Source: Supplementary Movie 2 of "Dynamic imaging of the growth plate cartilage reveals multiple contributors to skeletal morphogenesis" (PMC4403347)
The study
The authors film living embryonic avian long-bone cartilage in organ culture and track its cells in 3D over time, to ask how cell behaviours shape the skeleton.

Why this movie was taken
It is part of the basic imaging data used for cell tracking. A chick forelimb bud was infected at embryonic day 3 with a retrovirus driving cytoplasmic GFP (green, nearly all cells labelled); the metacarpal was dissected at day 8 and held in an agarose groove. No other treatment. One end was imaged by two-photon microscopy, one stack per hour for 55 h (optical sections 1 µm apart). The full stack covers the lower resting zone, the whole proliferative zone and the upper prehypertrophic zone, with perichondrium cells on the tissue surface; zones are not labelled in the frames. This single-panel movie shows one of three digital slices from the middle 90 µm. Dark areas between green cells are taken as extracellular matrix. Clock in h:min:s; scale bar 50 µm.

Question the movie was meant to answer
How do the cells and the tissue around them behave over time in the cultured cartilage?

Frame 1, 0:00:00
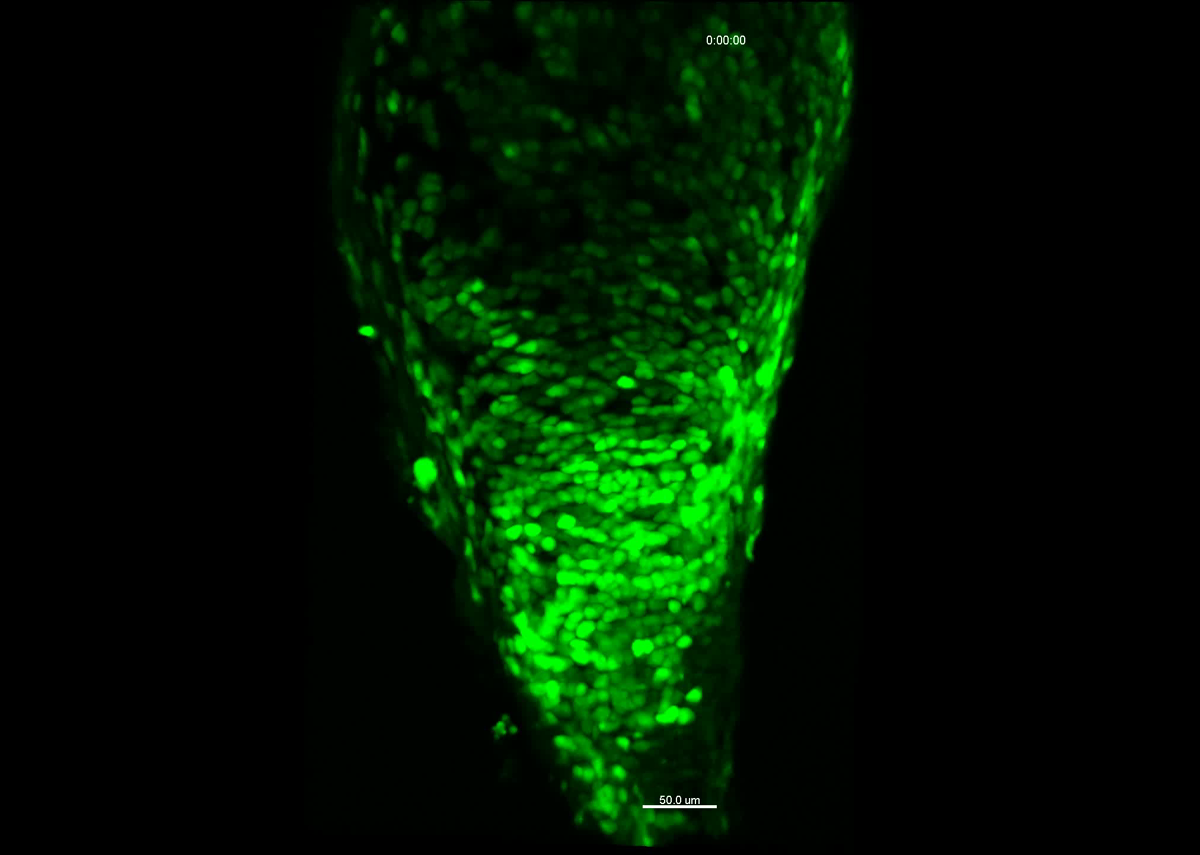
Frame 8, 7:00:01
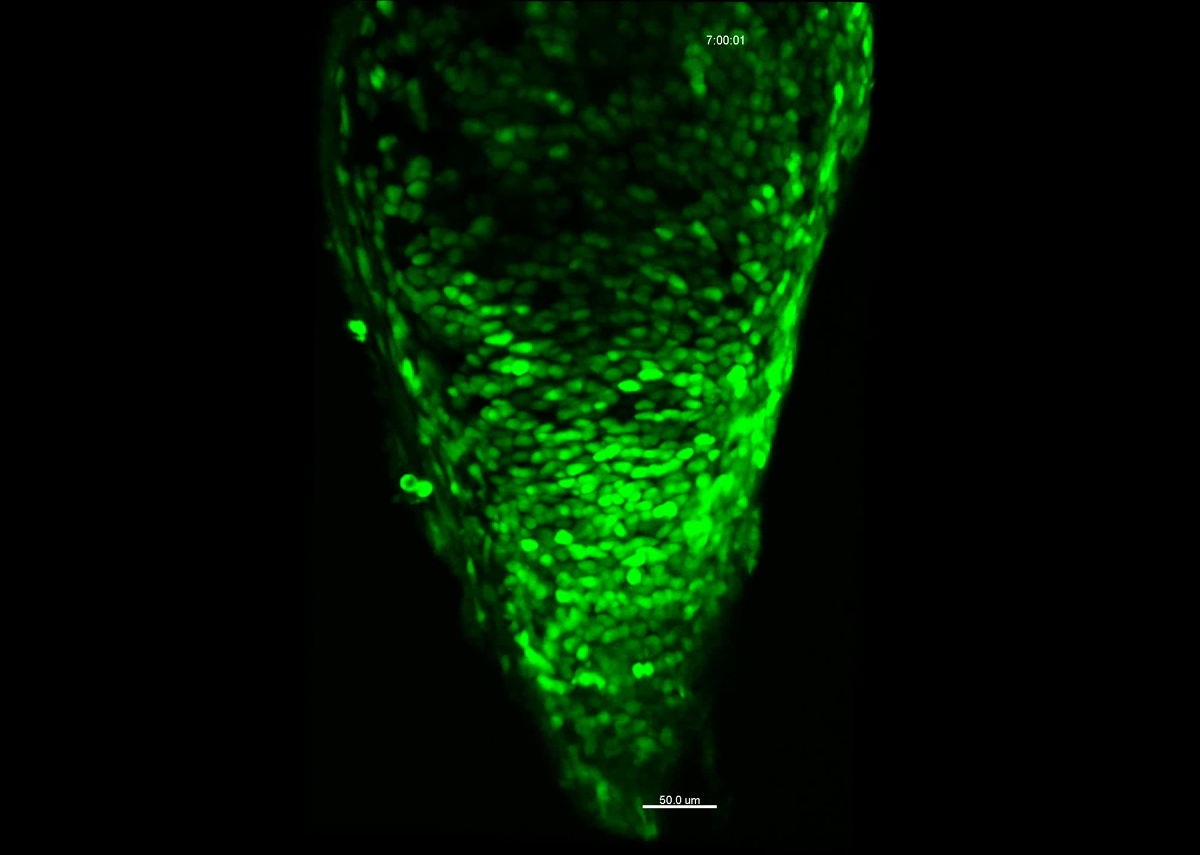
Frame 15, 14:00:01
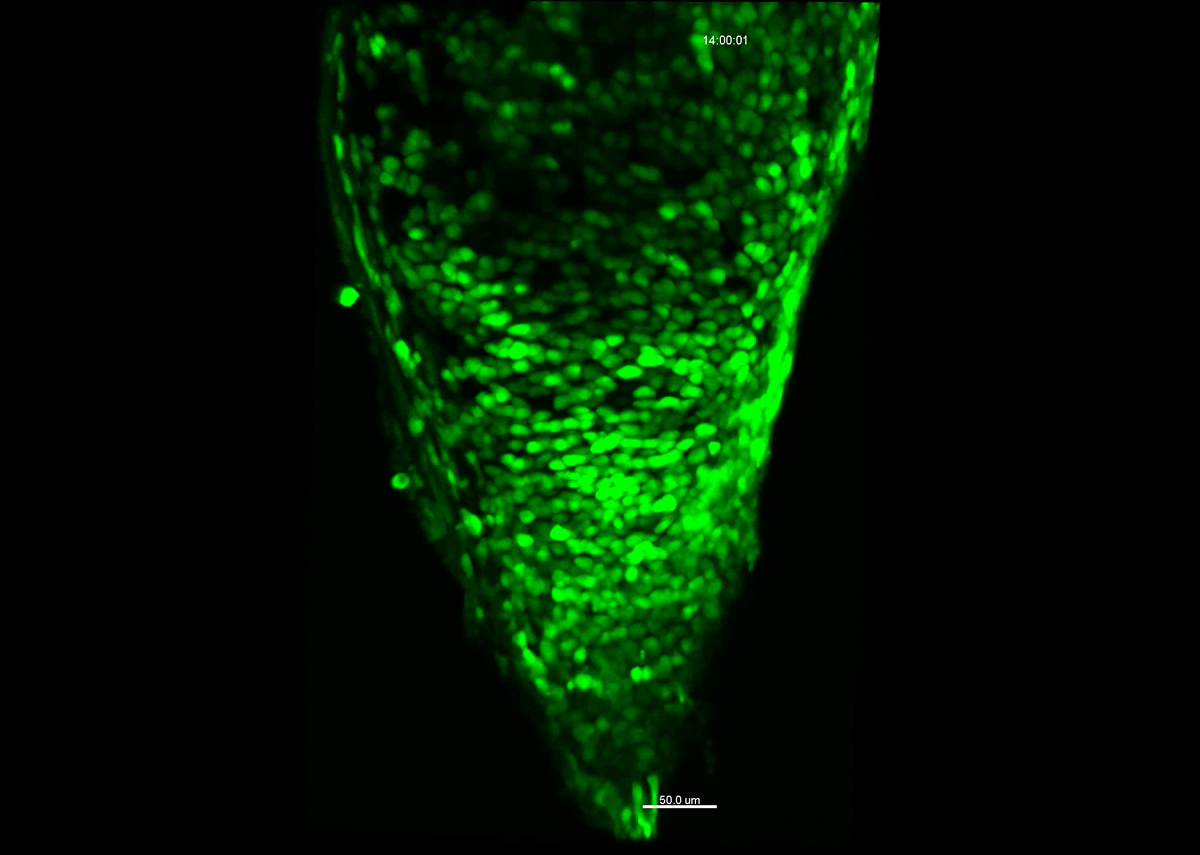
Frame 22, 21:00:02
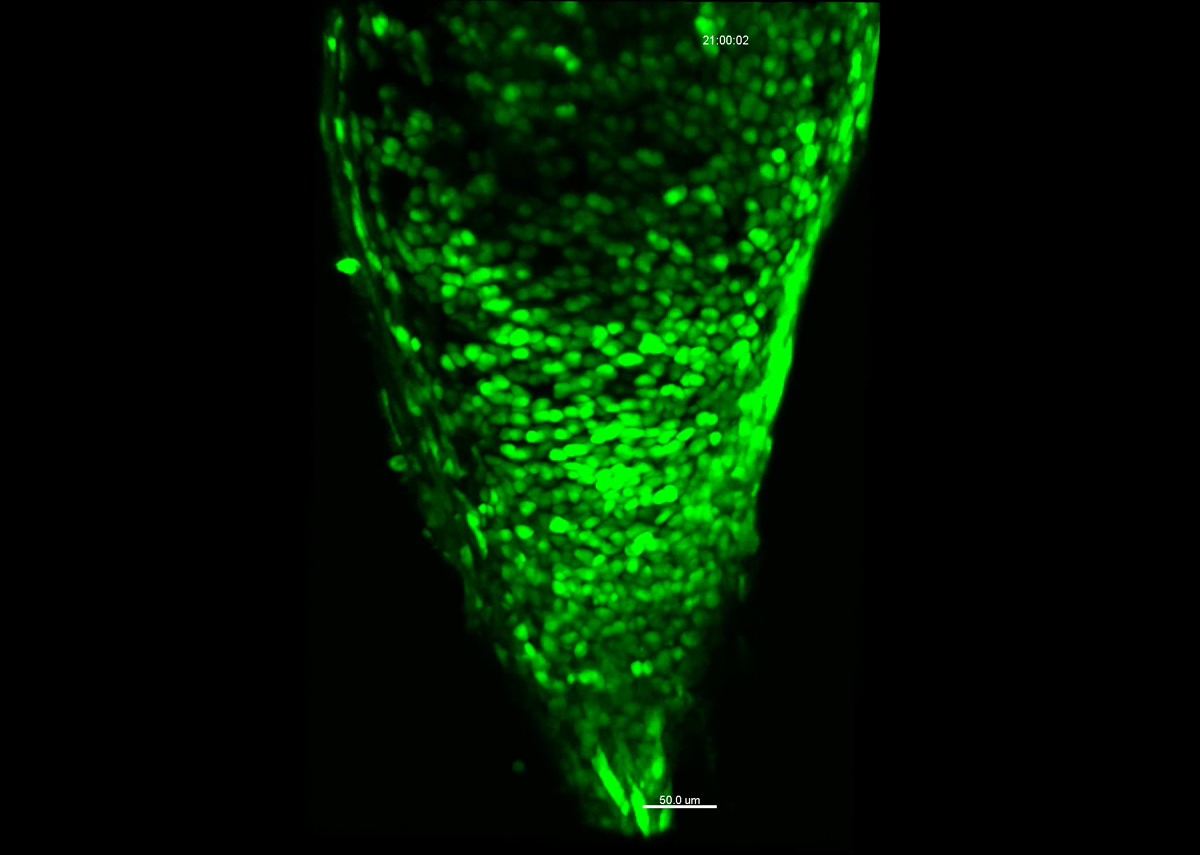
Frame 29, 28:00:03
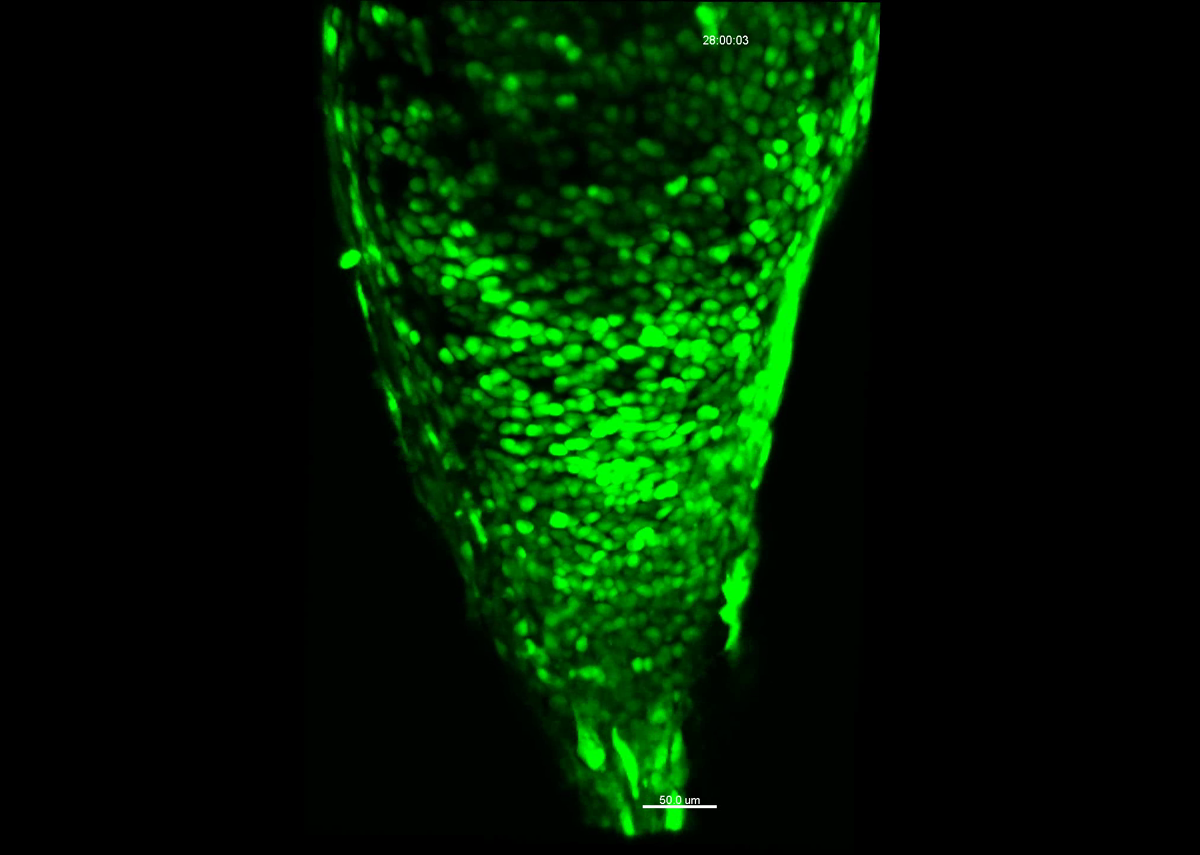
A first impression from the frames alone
Elongation nearly stalls at 21–35 h, then recovers in the same explant. Frames and earlier measurements: recognisable flat chondrocytes separate by 6–7% per 7 h at first, about 1% per 7 h at 21–35 h, then 2–4% per 4–6 h by the end, with neighbours and transverse layers unchanged. Established: explants can swell on transfer to new medium, and growth often declines in culture, but decline alone predicts no recovery. Inference: early swelling may mask a slow start that later picks up, or growth may stall against a stiffening matrix or sleeve that later yields. A changed metabolic or signalling state (Ihh/PTHrP, nutrients) is also possible. Part of the step at 42–43 h may be a change of depth.

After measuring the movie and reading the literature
Cultured chick cartilage growth stalls, then recovers
In one cultured chick wing cartilage, lengthening falls about eightfold by 21–35 h and then climbs back to about 60% of its starting rate, a plateau already drawn in the paper's own figures though never remarked on.

What drives the change is untested; the slow-down itself is firm. Cartilage that lengthens by matrix expansion might be expected to grow steadily or to fade in culture. This explant does neither. I matched local image texture between hourly frames and fitted a stretch to the core; known stretches were recovered to about 0.01%. Lengthening runs at 1.3% per hour for 7 h, falls to about 0.17% at 21–28 h and climbs to 0.8% at the end. Five of five overlapping sub-regions reach their trough at 23–27 h. The authors' 3D-segmented spots in Movie 3 and the thicker view in Movie 1 agree, but these are the same explant. Drift reverses without altering strain, and z motion is too small. A small jump at 42–43 h comes after recovery has begun.

The finding is not new. Fig 4f draws the rise, plateau and second rise, Fig 3b repeats it in polygons around 472 cells, and the velocity fan in Supp Fig 3c narrows and reopens. The text speaks of displacement direction and early matrix gain, never of a stall.

A culture or set-up transient is my best guess, at about 45%. The opening rate equals embryonic growth from E8 to E9, about 1.36% per hour. Two of two published unimaged culture sets gained about 32% and 49% in 24 h, while the imaged bone needed 55 h for 31%. Yet 24-h end-points cannot show a stall later than that, and the imaged bone was also infected and held in a groove. One quail explant dips too, but at 3–5 h; that mismatch argues against a developmental clock, with one explant per species.

Several measurements count against a tidy story. The chick's first phase widens the tissue almost as fast as it lengthens it, which suits swelling, although the quail's does not. I first took the margin as active during the stall. Repeated by side without saturated pixels, only one of two margins stayed active; the right slowed with the core. A slow-down of the whole explant, such as cooling, is therefore not excluded. Similar growth at exposed and unexposed ends argues against local light damage.

Shown: near-arrest and partial recovery in one chick explant, and an earlier dip in one quail explant. Inferred: any cause. The useful caution is that uniform spreading, as modelled, averages over an eightfold swing in rate. Repeated explants, imaged and not, measured every few hours with medium and temperature logged, would decide.

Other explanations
1. Early passive swelling masks a slow start (about 20%). FOR: the first chick phase is broad as well as long (1.37 y, 1.1 x %/h) and the last mainly long (0.83, 0.36); early gain is in dark matrix space (Fig 4f). AGAINST: so thin a tissue should equilibrate in minutes (inference); the opening rate equals the embryonic one; the quail's first phase is mainly lengthwise (x about 0–0.4). A mixture is possible.
2. Whole-explant slow-down such as cooling or stage failure (about 10%; raised after a further test). An earlier pooled test favoured an active margin (0.013 to 0.018 while the core fell). Split by side with saturated pixels removed, only 1 of 2 margins stays active: left 0.33 to 0.52, right 0.23 to 0.14–0.16, falling with the core (0.137 to 0.110). The right has only 27–60% usable pixels. So this rival is not excluded.
3. Stall against stiffening matrix, sleeve or agarose that later yields (about 12%). No mechanical measurement. AGAINST: width stalls with length, and 5 of 5 sub-regions trough within 4 h.
4. Intrinsic developmental phase, Ihh/PTHrP included (about 10%). AGAINST: different timing in quail; unimaged 24-h growth near or above embryonic. No direct test.
5. Artefact of drift, tilt, focus or scale (about 3%). AGAINST: a check controls; z motion about 10–20 µm over 220 µm (Fig 2c) gives under about 0.5% foreshortening against a roughly 15-point rise in stretch after 30 h.

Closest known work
PMC4403347 (source, opened): the same data, with the plateau and second rise drawn in Figs 3b and 4f. Left as new: only the hourly rate curve, the control that drift does not make it, and naming the early quail dip.
PMC6037772 (opened, keyword passages): two-photon imaging of fetal mouse ulna, 6–18 h windows, matrix and cell area by zone; no stall and recovery in the passages seen, and too short to show a 55-h course.
Not opened, abstract openings only: PMC5634781 (chick cartilage clones and sister-cell pivoting), PMC5226350 (mouse metatarsal culture said to mimic in vivo growth rate), PMC4419272 (chick limb deformation maps). Six searches of the open set; classic organ-culture papers may lie outside it.

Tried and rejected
Drift (rigid motion reverses without changing strain; synthetic shifts give zero). Tilt (z motion too small). The 42–43 h jump as cause of recovery (about 10 h too late; its own cause, medium, optics or focus, is not resolved). One region driving the curve (5 of 5 sub-regions agree). Exclusion of global cooling: withdrawn, since only 1 of 2 margins stayed active in the repeat test. A first matching script returned no output and was replaced. Cell-size change not measured because saturated pixels rise from 0.7% to 2.0%.

